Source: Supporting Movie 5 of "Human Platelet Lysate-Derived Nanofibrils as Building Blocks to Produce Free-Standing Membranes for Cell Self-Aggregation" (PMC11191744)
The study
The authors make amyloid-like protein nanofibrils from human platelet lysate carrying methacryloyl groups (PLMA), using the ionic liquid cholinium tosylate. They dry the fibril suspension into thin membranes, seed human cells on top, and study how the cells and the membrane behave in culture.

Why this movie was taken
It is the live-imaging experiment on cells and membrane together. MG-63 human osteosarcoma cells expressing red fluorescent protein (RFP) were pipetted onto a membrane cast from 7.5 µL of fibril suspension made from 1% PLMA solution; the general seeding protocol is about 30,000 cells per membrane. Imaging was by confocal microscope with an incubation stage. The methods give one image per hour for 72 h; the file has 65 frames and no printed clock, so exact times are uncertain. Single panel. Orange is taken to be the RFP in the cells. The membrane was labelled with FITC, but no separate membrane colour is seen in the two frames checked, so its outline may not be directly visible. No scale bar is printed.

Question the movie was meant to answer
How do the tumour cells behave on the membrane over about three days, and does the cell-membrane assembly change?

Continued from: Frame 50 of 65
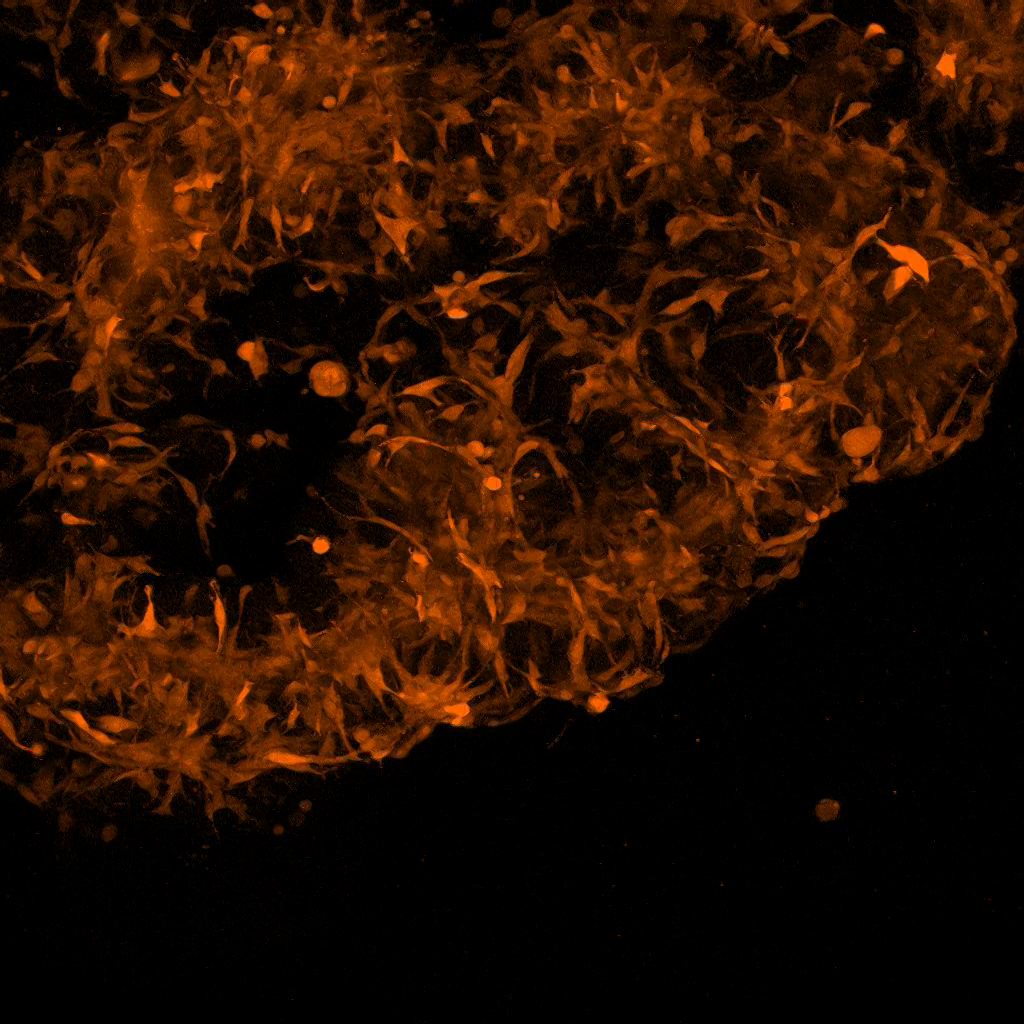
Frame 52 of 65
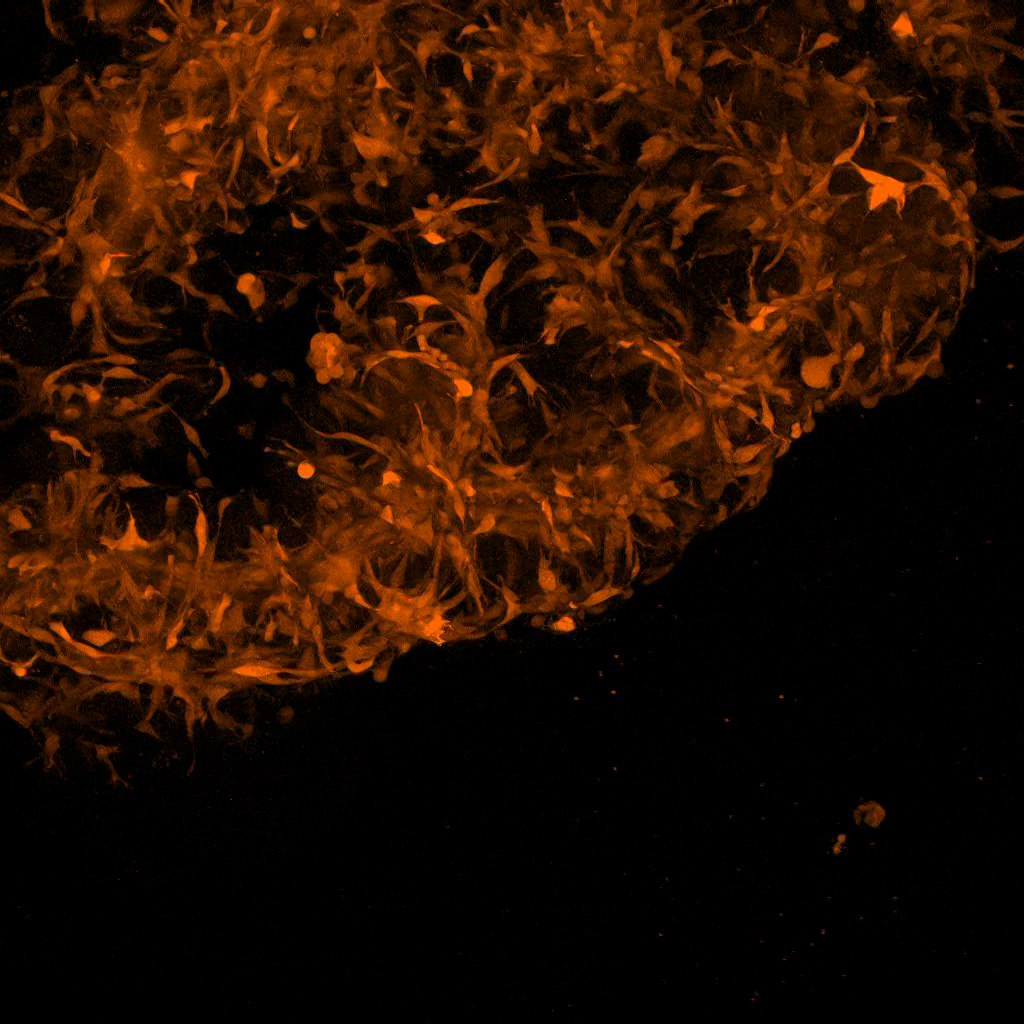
The MG-63 network is tightening its sheet at close to its usual slow pace while several rounded cells regain grip. Beyond the shared shift, distances shorten by about 3% on average: the mats along the rim barely change, but the central aggregate ends about 7% closer to cells facing it across the sparse gap, consistent with actomyosin pulling, or inward curling, where the sheet is weakest.

The bright body on the lower rim pushes out many short spikes, the shoulder oval develops a point, and the bright sphere on the central chain becomes oval with its neighbours closely aligned. These changes favour temporary adhesion loss over mitosis. The ball with one tail stays round beside fine processes, still without daughters. Faint rounded cells beyond the lower rim also give way to spiky forms, probably spreading on the curled edge, though focus could contribute.

The large sphere opens into a grape-like group, confirming a multicellular cluster. It lags behind the sheet and ends against the arched cells beside the gap, so firm attachment is unproven. The outside cluster, now ring-like, also moves independently.

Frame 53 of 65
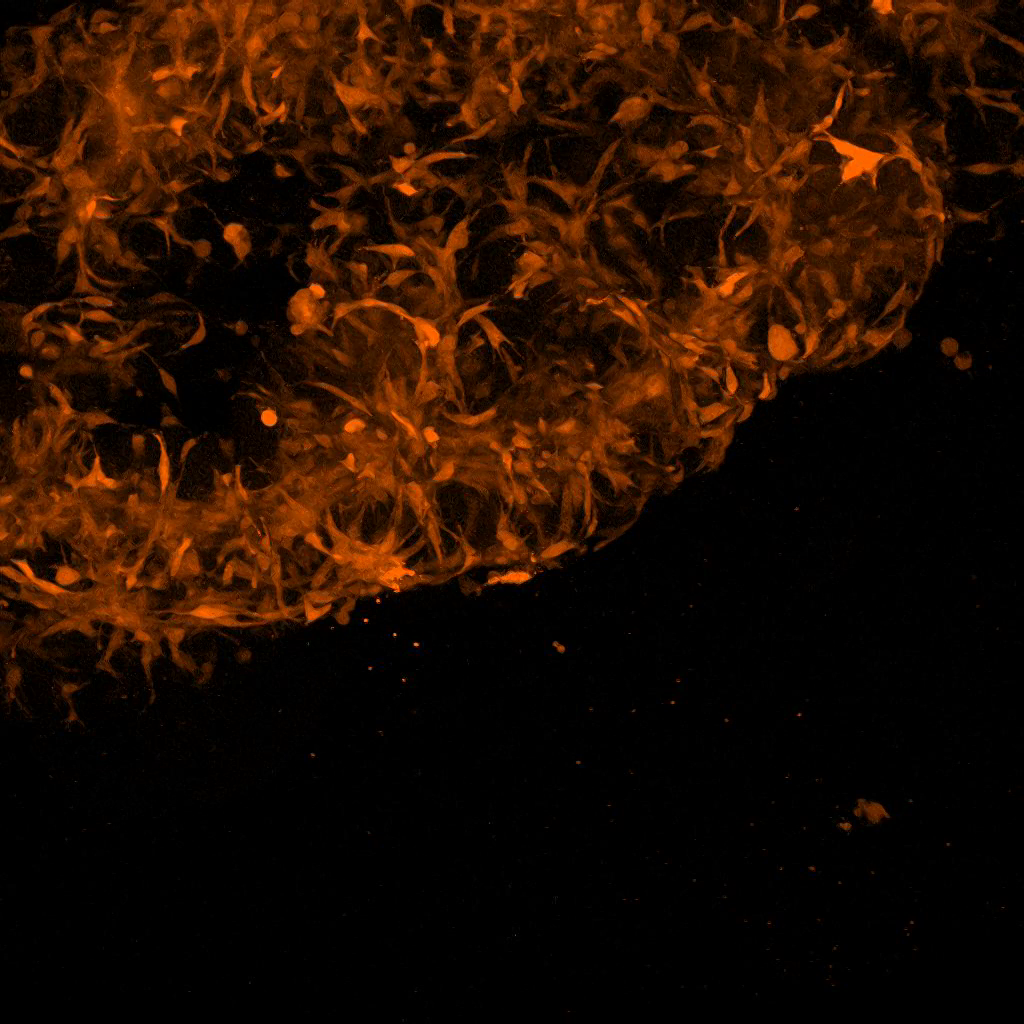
The MG-63 network is still shortening its sheet, while the whole sheet slides and turns about 2 degrees. The ragged outside cluster barely moves, so this looks like real sheet movement rather than recentring, provided the cluster rests on the dish. Beyond that motion, the central aggregate ends only about 1% closer to the lower rim and shoulder, but about 4% closer to the cells across the sparse gap, so traction or inward curling still acts most where cells are scarce.

The grape-like cluster now travels with the sheet and smooths beside the arched cell, suggesting a firmer hold. That arched cell's rounded end broadens and joins a strand running downward. An angular cell below it becomes oval, and the bright ball at the gap edge stays round without daughters.

On the lower rim, the spiky body loses its distinct spikes and a neighbour becomes ragged and elongated, with bright granules just outside. Cell fragmentation is possible, which weakens the earlier reading of renewed grip, but drifting debris cannot be excluded. Rounded cells appear off the shoulder, probably unanchored.

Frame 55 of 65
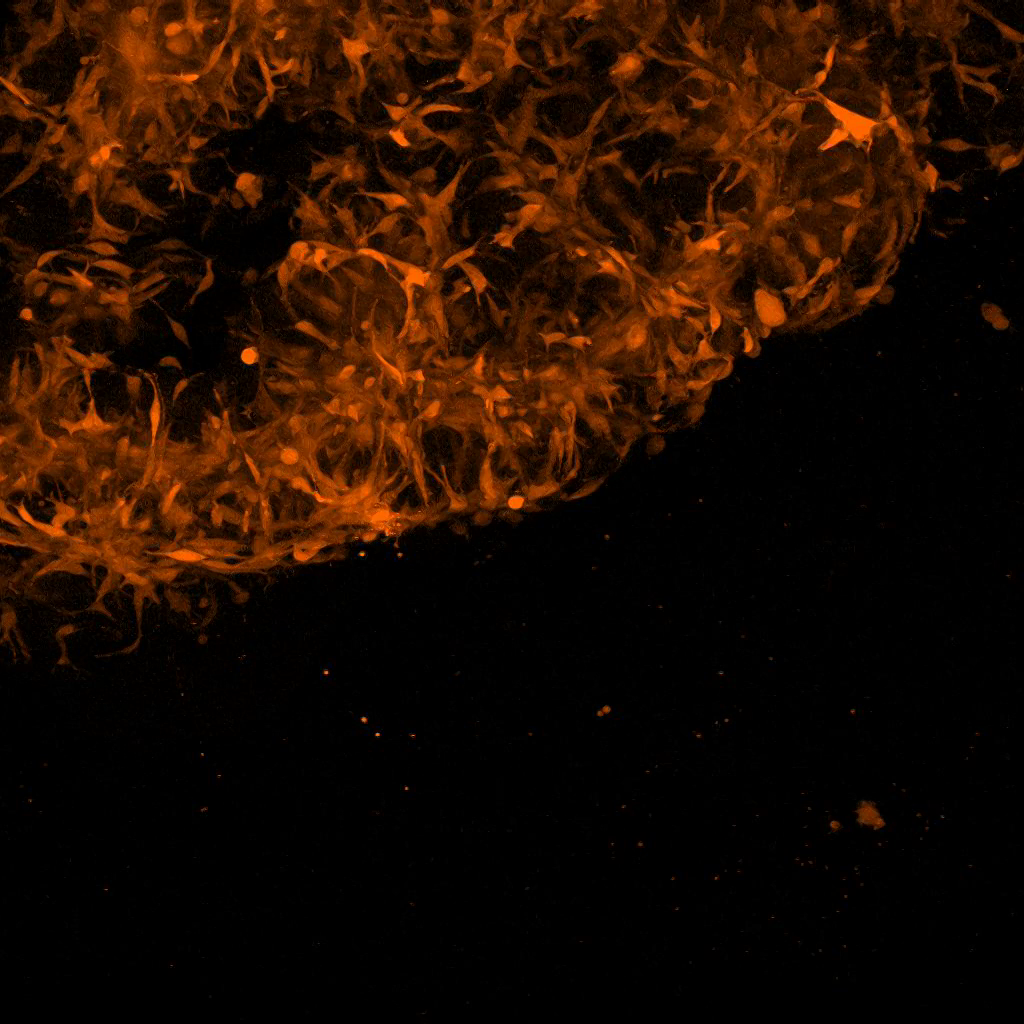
The MG-63 network is still tightening its sheet and is now incorporating loose cells. The sheet slides and turns about 2 degrees further, then swings about 1 degree back, while the outside cluster barely moves. Beyond that motion, most outer distances shorten by only 0-4%, but cells facing across part of the sparse gap end roughly 7-12% closer, so traction or inward curling still acts mainly there.

The captured cluster goes from lobed to ring-like, then flattens against the arched cell. A curved process from it runs down the gap edge, so its cells have probably adhered and joined the cord.

The ragged neighbour on the lower rim was not fragmenting; it smooths into a capsule, then a bright ball, through adhesion loss or mitotic entry. The once-spiky body there does break up, shedding more granules, which strengthens the case for death at that spot. The ball at the gap edge still has no daughters, which argues against ordinary mitosis if frames are roughly hourly. The rounded pair off the shoulder drifts away, unanchored.

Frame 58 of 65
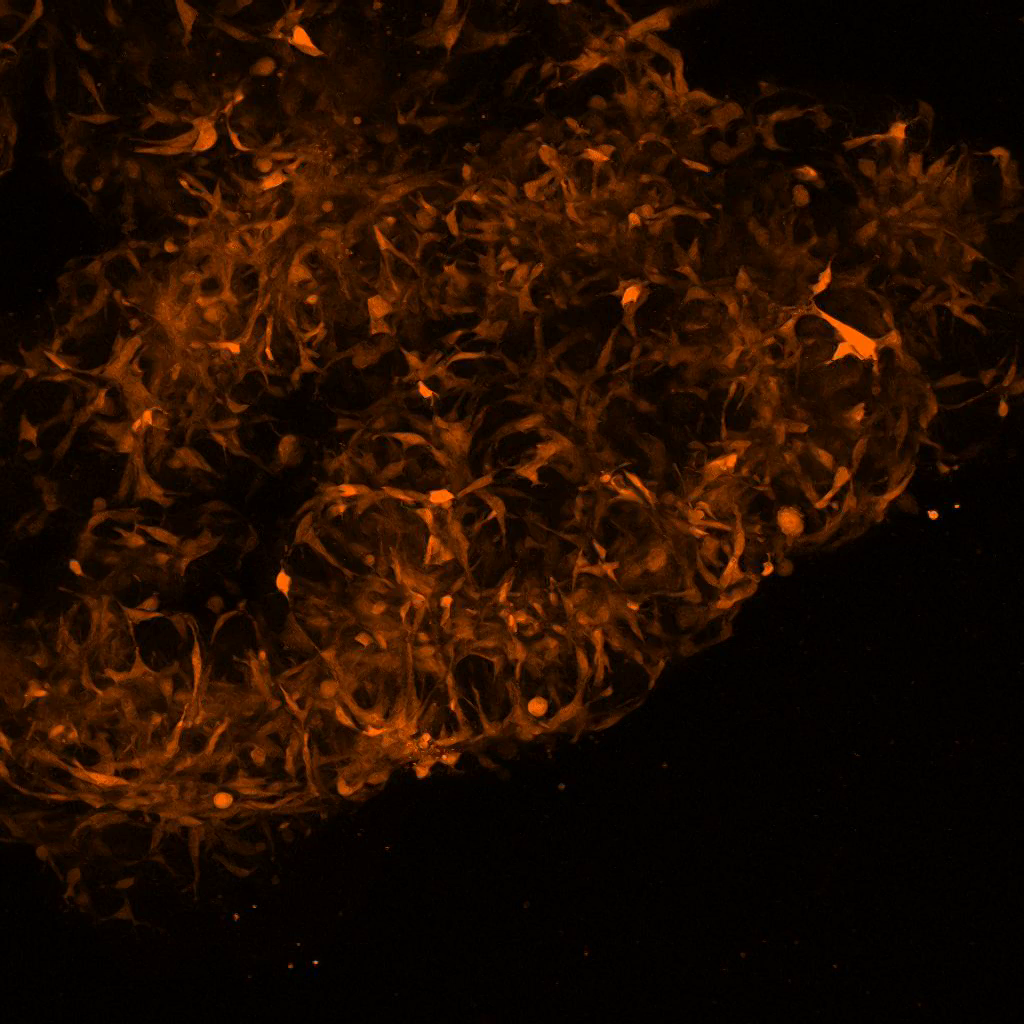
The MG-63 network is still shortening its sheet, most strongly across the sparse gap. The sheet first slides and turns while the outside cluster stays put, so it really moves; the final jump, which takes that cluster out of view, is probably recentring. With both removed, outer distances shorten by about 2-6%, but the central aggregate ends roughly 14% closer to the cell facing it across the gap, through traction or inward curling. The jump exposes empty space beyond the shoulder, so the sheet is a lobed, cell-dense body with a second margin there.

Grip keeps turning over. The long-lived ball at the gap edge finally becomes a teardrop with fine processes, as one undivided cell, so temporary adhesion loss fits better than mitosis. Conversely, a bright spindle on the lower rim shortens to an oval, then a sphere, through detachment or mitotic entry. The neighbouring rim ball remains undivided, and the granular body persists. RFP dims everywhere together, suggesting imaging conditions or focus, not lost expression.

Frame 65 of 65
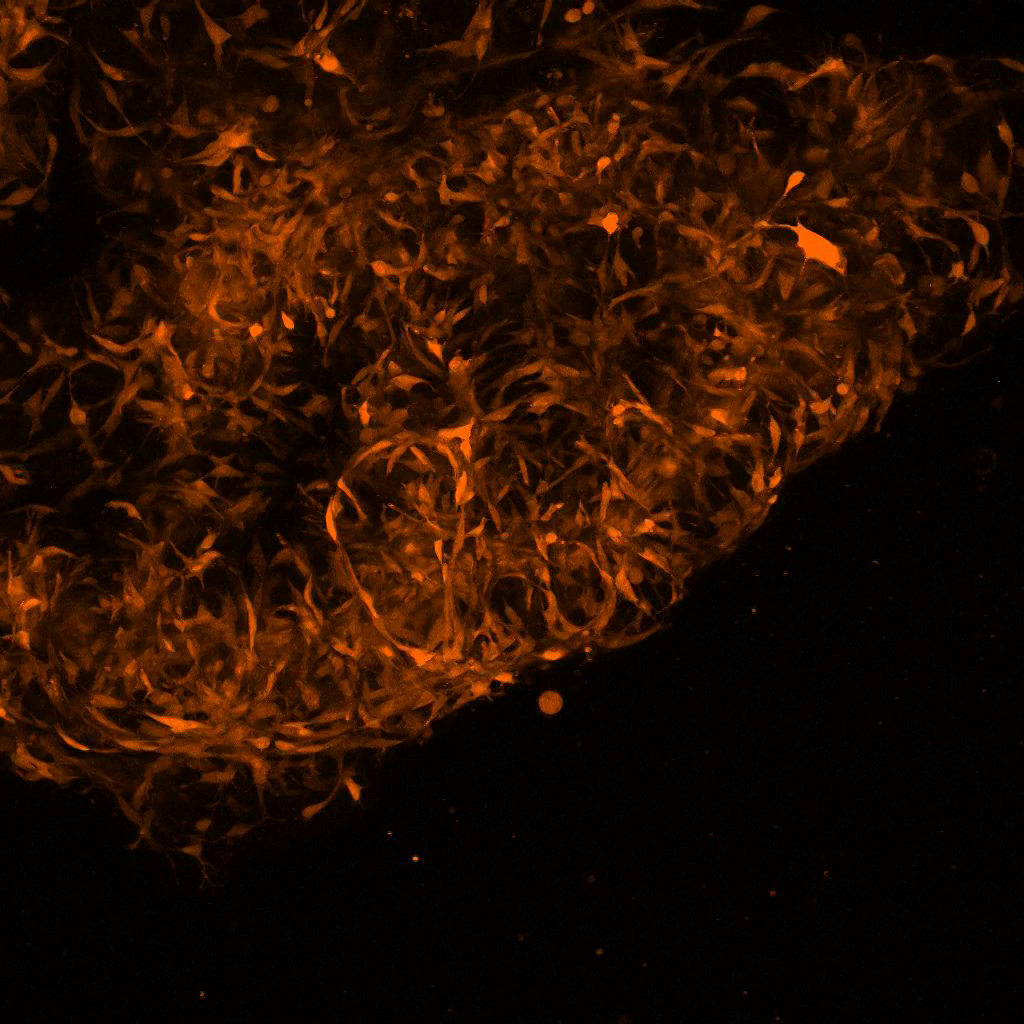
The MG-63 network keeps compacting its sheet, and one of its cells divides. The bright lower-rim spindle that had rounded up splits by the next frame into two equal bodies, which stay paired and then move apart along the rim fibres, each lengthening. Rounding, equal splitting and re-elongation are what mitosis looks like.

Beyond the shared shift, distances shorten by about 8% on average. The neighbouring rim ball, which never divided, slips outside as the margin retreats past it, so it had lost its hold. The teardrop cell stretches into a spindle in a nearly continuous hoop from the arched cell to the lower rim; the hoop may carry tension around the gap.

At the shoulder, the smooth oval body gives way to an elongated one, which next trails far outside as a long strand. The strand beads, breaks into fragments and is gone, probably a detaching cell or cell process drawn out under load. RFP brightens gradually, about as much as the sheet crowds, so packing rather than new imaging settings probably explains most of it.

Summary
MG-63 cells turn a passive fibril mat into a contractile sheet: they adhere, spread and link into a network whose pulling probably compacts the layer beneath. At the start the cells are detached spheres, held inside a smooth margin. The sheet does not shrink until cells begin to spread, about frame 4. Landmark spacing then shortens by about 3% per frame until about frame 21, about 2% per frame to frame 30, and a little over 1% per frame to the end, without a pause. Chained over all frames, spacing falls to roughly 30% of its starting value. By frame 17 (about 16 h if frames are hourly) the rim is lobed and the sheet creased; from frame 24 aligned cells form cords, and individual links form, thin and break. By frame 42 (about 41 h) dense mats surround a sparse interior, which then takes most of the shortening and largely fills with spread cells by frame 65 (about 64 h). Throughout, some cells round up and respread, a few probably die, and loose clusters drift past or join. One cell on the rim visibly divides (frames 57-62). Actomyosin traction through integrins is the likely engine, but neither was labelled.

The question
The movie answers most of this. It clearly shows tumour cells attaching, spreading and connecting (frames 1, 9, 17, 31), and the cell-covered layer becoming smaller, denser and lobed. A faint glow from the membrane ends at the same margin, retreats with it and gathers into creases (frames 1-21), so the mat itself shrinks and folds. How much is flat shrinkage and how much curling stays unknown, because depth is not shown. The recording is joined from short runs with changes of field and brightness between them; shrinkage continues at a similar rate across the joins, so they do not create it. In fibroblast-filled collagen, cell-free matrices do not compact and disrupting actin reversibly stops compaction (PMC6650198), which makes traction likely here, but no cell-free membrane or inhibitor was filmed. Proliferation is shown for one cell but its rate is unresolved: within each unbroken run the RFP summed over the same patch changes by only about -4 to +11% while the patch shrinks, so most crowding is gathering.

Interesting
1. Shortening is very uneven late on: the edges of the sparse gap shorten by up to 12% over frames 42-45, while the dense rim mats shorten by 0-3%. Dense mats may already be packed to their limit, or the thin interior may be the part that yields or folds. The pattern is measured; its cause is a guess. Imaging FITC in depth and tracking beads in the membrane would separate these.

2. Rounding has different fates. The gap-edge ball stays round for about eight frames and then respreads undivided into a nearly continuous hoop of cells; a rim cell rounds, stays round and is left outside; another rim cell rounds for about one frame and divides. The duration of rounding may therefore separate mitosis from lost adhesion. I am confident of the three fates, less of the rule. Paxillin and histone reporters would test it, and blebbistatin would test the role of tension.

3. A floating cluster lodges beside the gap (frame 50) and apparently flattens into the cord by frame 55. Recapture could therefore add cells without division. Confidence is moderate, as its origin is not seen. Adding differently labelled clusters late, or washing early, would measure this.

